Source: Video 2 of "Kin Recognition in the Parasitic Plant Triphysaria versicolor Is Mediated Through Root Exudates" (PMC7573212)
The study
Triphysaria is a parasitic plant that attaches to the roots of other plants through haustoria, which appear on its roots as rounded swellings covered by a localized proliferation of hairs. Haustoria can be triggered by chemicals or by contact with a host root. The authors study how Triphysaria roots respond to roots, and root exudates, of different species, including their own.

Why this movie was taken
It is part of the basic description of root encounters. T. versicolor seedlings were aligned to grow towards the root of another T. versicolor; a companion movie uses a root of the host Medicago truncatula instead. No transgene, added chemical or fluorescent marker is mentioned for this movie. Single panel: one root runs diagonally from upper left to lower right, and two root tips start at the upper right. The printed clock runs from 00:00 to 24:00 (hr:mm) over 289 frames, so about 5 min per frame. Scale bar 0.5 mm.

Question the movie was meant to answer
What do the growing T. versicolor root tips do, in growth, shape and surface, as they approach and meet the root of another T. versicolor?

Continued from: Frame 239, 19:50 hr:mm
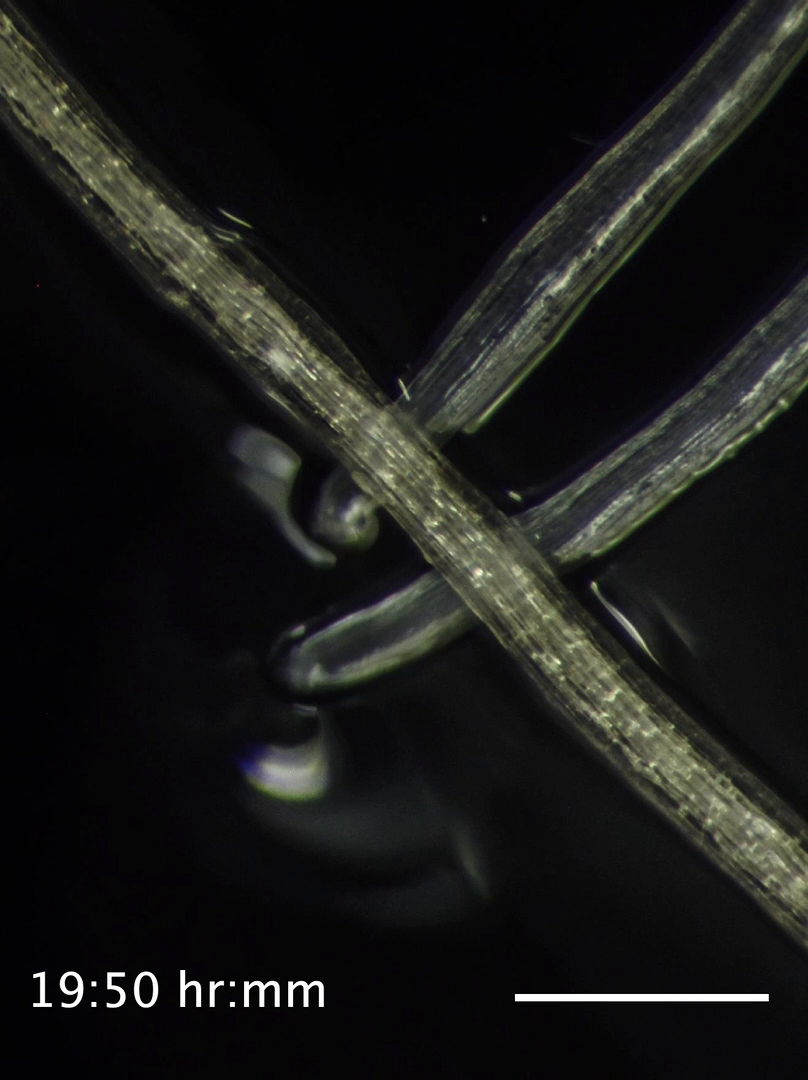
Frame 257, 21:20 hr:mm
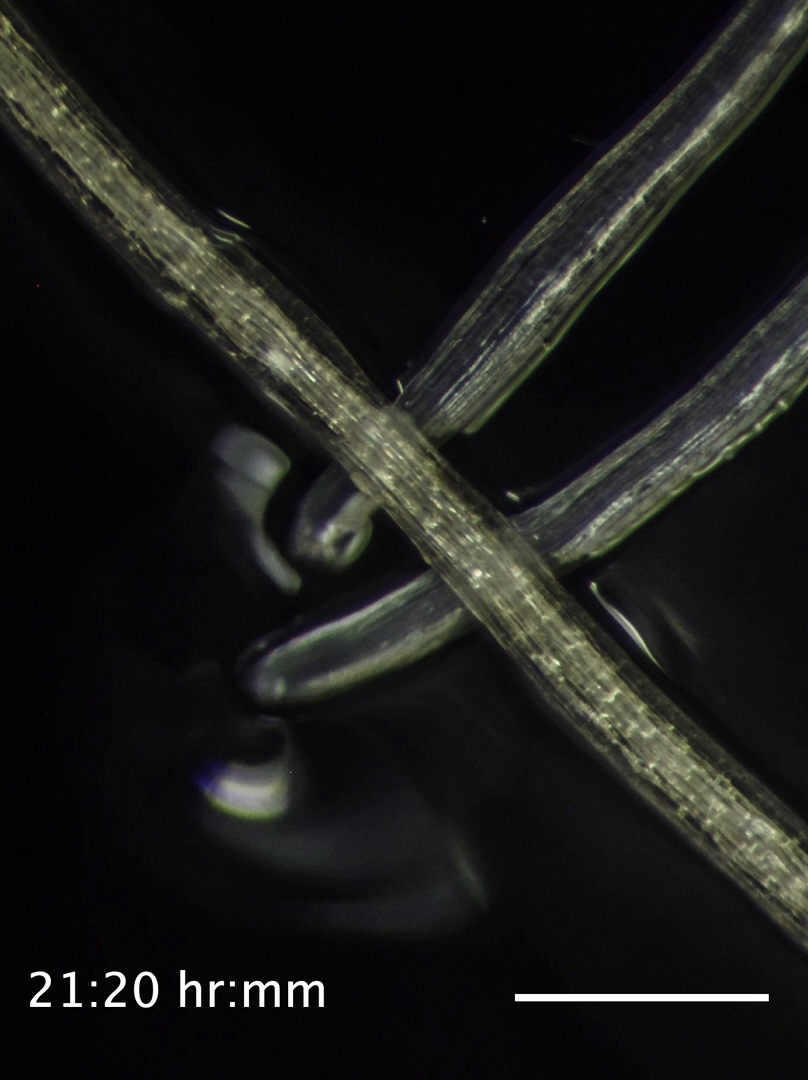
Both roots keep growing away from their conspecific, so passing under kin tissue still has not switched either one into an obvious haustorial program. The first root's apex gains about 70 µm in 90 minutes, 45-50 µm/h, close to its approach pace and without a pause. Its exposed length is now over 0.4 mm and still slender and hairless, so cells behind the meristem are probably still lengthening mainly along the axis.

The second root extends about 60-65 µm, or 40-45 µm/h, so it has not slowed appreciably. A short shaft now shows behind its end, which argues strongly against an outgrowth of the target. The end looks slightly broader than this shaft, and the dark, bright-rimmed spot travels with it and enlarges. A tilted cap with liquid bending light around it would explain both; early radial swelling remains possible, but without a hair tuft it is not a recognisable haustorium.

Far back on the same root, on the approach side about 0.6-0.7 mm behind the apex, a small bright bump appears on the lower flank from about 20:50. It is probably a second epidermal cell starting a root hair. With only the one earlier hair on the opposite flank, this is sparse, ordinary hair formation in mature tissue rather than a haustorial tuft.

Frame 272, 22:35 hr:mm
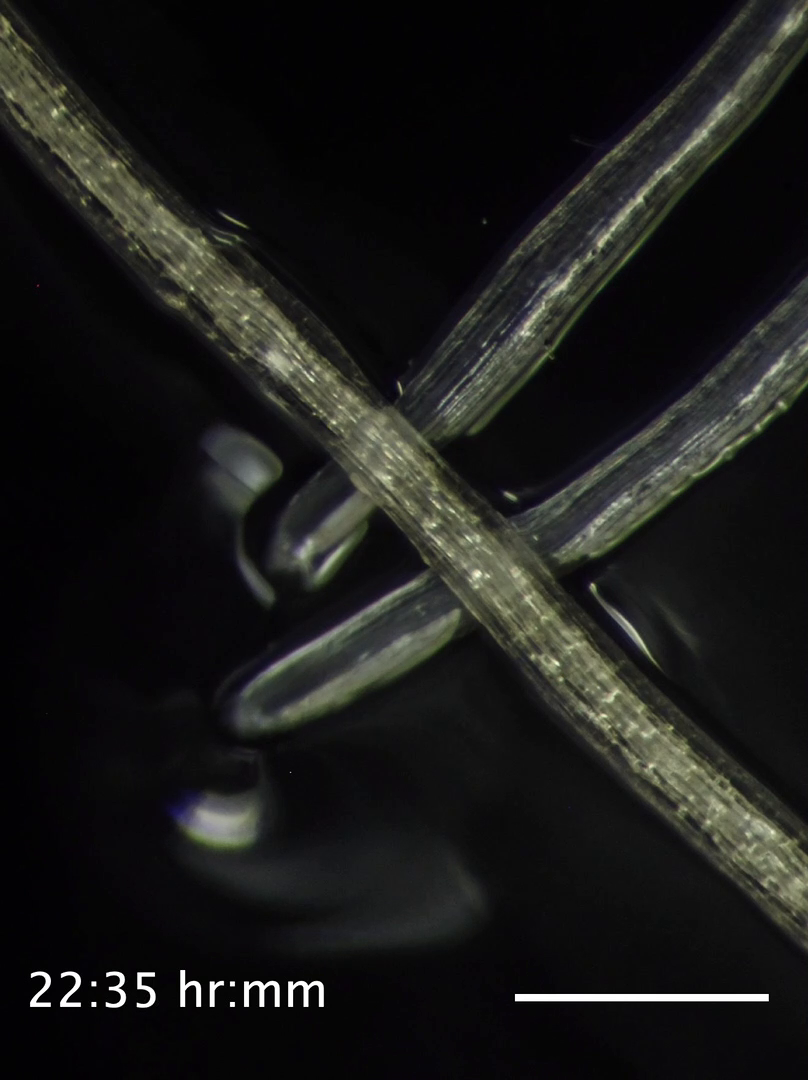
Both roots are still elongating past their conspecific without any sign of slowing. The first root's apex gains about 65-75 µm in 75 minutes, 50-60 µm/h, matching its approach pace. Its shaft keeps its width, so cells behind the meristem are probably still lengthening mainly along the axis. The bright point on its apical flank fades, as expected of mucilage, a loose cap cell or bent light, and not of a growing hair.

The second root extends about 50-55 µm, or 40-45 µm/h, the same steady pace as before. The bright-rimmed dark spot near its end draws out into an open slit along one flank: its front advances with the tip while its rear stays almost in place. That suits a liquid film stretched beside the moving root, so the apparently broader end was probably partly this film. Radial swelling now looks less likely, and neither exposed tip has a hair tuft.

On this root's older shaft, before the crossing, the bump on the lower flank has become a thin projection that clears the outline by about 21:55 and keeps lengthening. A genuine hair therefore grows out sideways and is easily seen here, which strengthens the reading that both apices are hairless.

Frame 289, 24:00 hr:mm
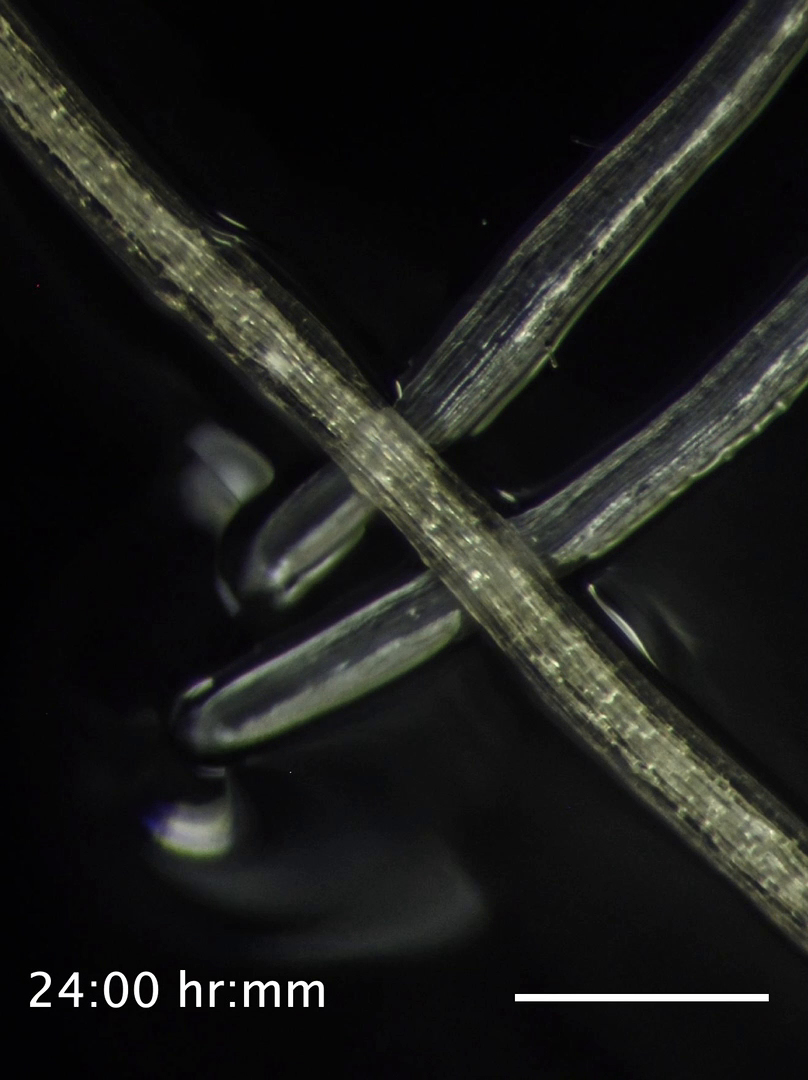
Both roots are still elongating at the end of the day, having treated their conspecific as an obstacle to grow under. The first root's apex gains about 80-90 µm in 85 minutes, near 60 µm/h, and its slender shaft now extends about 0.6 mm beyond the crossing. The second advances roughly 65 µm, still about 45 µm/h. Both keep their width, as expected if cells behind the meristem still expand mainly lengthwise. From about 23:20 a bright streak forms on the first root's apical flank and travels with it; it is probably light bent by mucilage or liquid at the cap. A real hair looks different: the one on the second root's older shaft projects outward and has grown to about 40 µm, roughly 0.7 mm behind the apex.

This hair and the earlier one on the opposite flank are the only ones to grow out on either visible shaft. So few, so far back and with no local swelling, they fit ordinary root-hair differentiation.

Some 21 h after the first encounter and about 9 h after the second, no haustorial swelling or hair tuft is visible. Conspecific signals may be too weak or not recognised, but the covered segments remain unseen, and without a host root here, these roots' competence to form haustoria is untested.

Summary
Cells made in each *T. versicolor* root tip lengthen behind the apex and push it forward; a haustorium would require local radial swelling and dense hair growth instead. Here axial growth continued throughout. The first tip approached at about 60 µm/h, reached the conspecific root's margin by about 02:30-03:00 and disappeared beneath it. Its shaft kept sliding under the target, and its apex emerged from about 06:30. Its visible advance slowed to 20-30 µm/h between about 08:00 and 17:00, then recovered to 50-60 µm/h, leaving about 0.6 mm exposed by 24:00.

The second tip bent early and approached at about 25-30, then 15-20 µm/h. It reached the margin between about 12:30 and 14:40, slid underneath while its shaft kept moving, and emerged from about 17:30. It then advanced at a fairly steady 40-50 µm/h. Over 24 h the two apices moved roughly 1.0 and 0.75 mm. Neither exposed tip formed a swelling or hair tuft, and the target showed no obvious local response. The second root did grow two single hairs, from about 11:00 and 20:50, some 0.6-0.7 mm behind its apex and on opposite flanks, which is probably ordinary root-hair formation.

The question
The tips grow up to the conspecific root, pass beneath it and keep elongating, staying slender and without a hair tuft. The 00:00 frame shows the approach, 11:10 and 16:20 the first root's emergence, 19:00 the second's, and 24:00 both slender shafts beyond the crossing. The *Medicago* companion movie shows the contrast. There the first tip reaches the host at about 03:00-04:00, swells just behind the apex by about 06:00 and bears hairs by about 07:00. The second swells and grows hairs from about 08:00, apparently before touching. Both end as dense tufts held at the host. Such a response would have been easy to see here within the same hours. The answer is therefore clear for the growth, shape and surface of visible parts, but the segments under the target are obscured, firm contact is inferred, and only two tips are followed per movie. It cannot show why no haustorium forms, nor that these particular roots could make one. Some related species do form haustoria on themselves [PMC6726735], so the lack of response is not universal in the family.

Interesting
1. The second root slowed before visible contact, then apparently crossed at 40-50 µm/h. A diffusible signal or a liquid bridge might restrain the tip; growth out of plane could also mimic slowing. Confidence is low. Side-view imaging beside a live root, a killed root and an inert fibre would separate these.

2. The first root recovered speed only hours after emerging. Friction at the crossing may have eased, or the tip may have turned into the image plane. The change in visible speed is fairly certain, its cause is not. Three-dimensional tracking of cell elongation, with force sensing, would test it.

3. Both roots went under the target rather than stopping or turning along it, whereas the tips in the companion movie stopped at the host. This could reflect touch-guided growth, gravity or simply a gap in the medium here, and haustorial growth arrest there. The path is well supported, its cause unknown. Rotating the plates, changing gel stiffness and repeating with inert fibres would help; lifting the target and sectioning the crossings would also reveal any hidden haustorium.

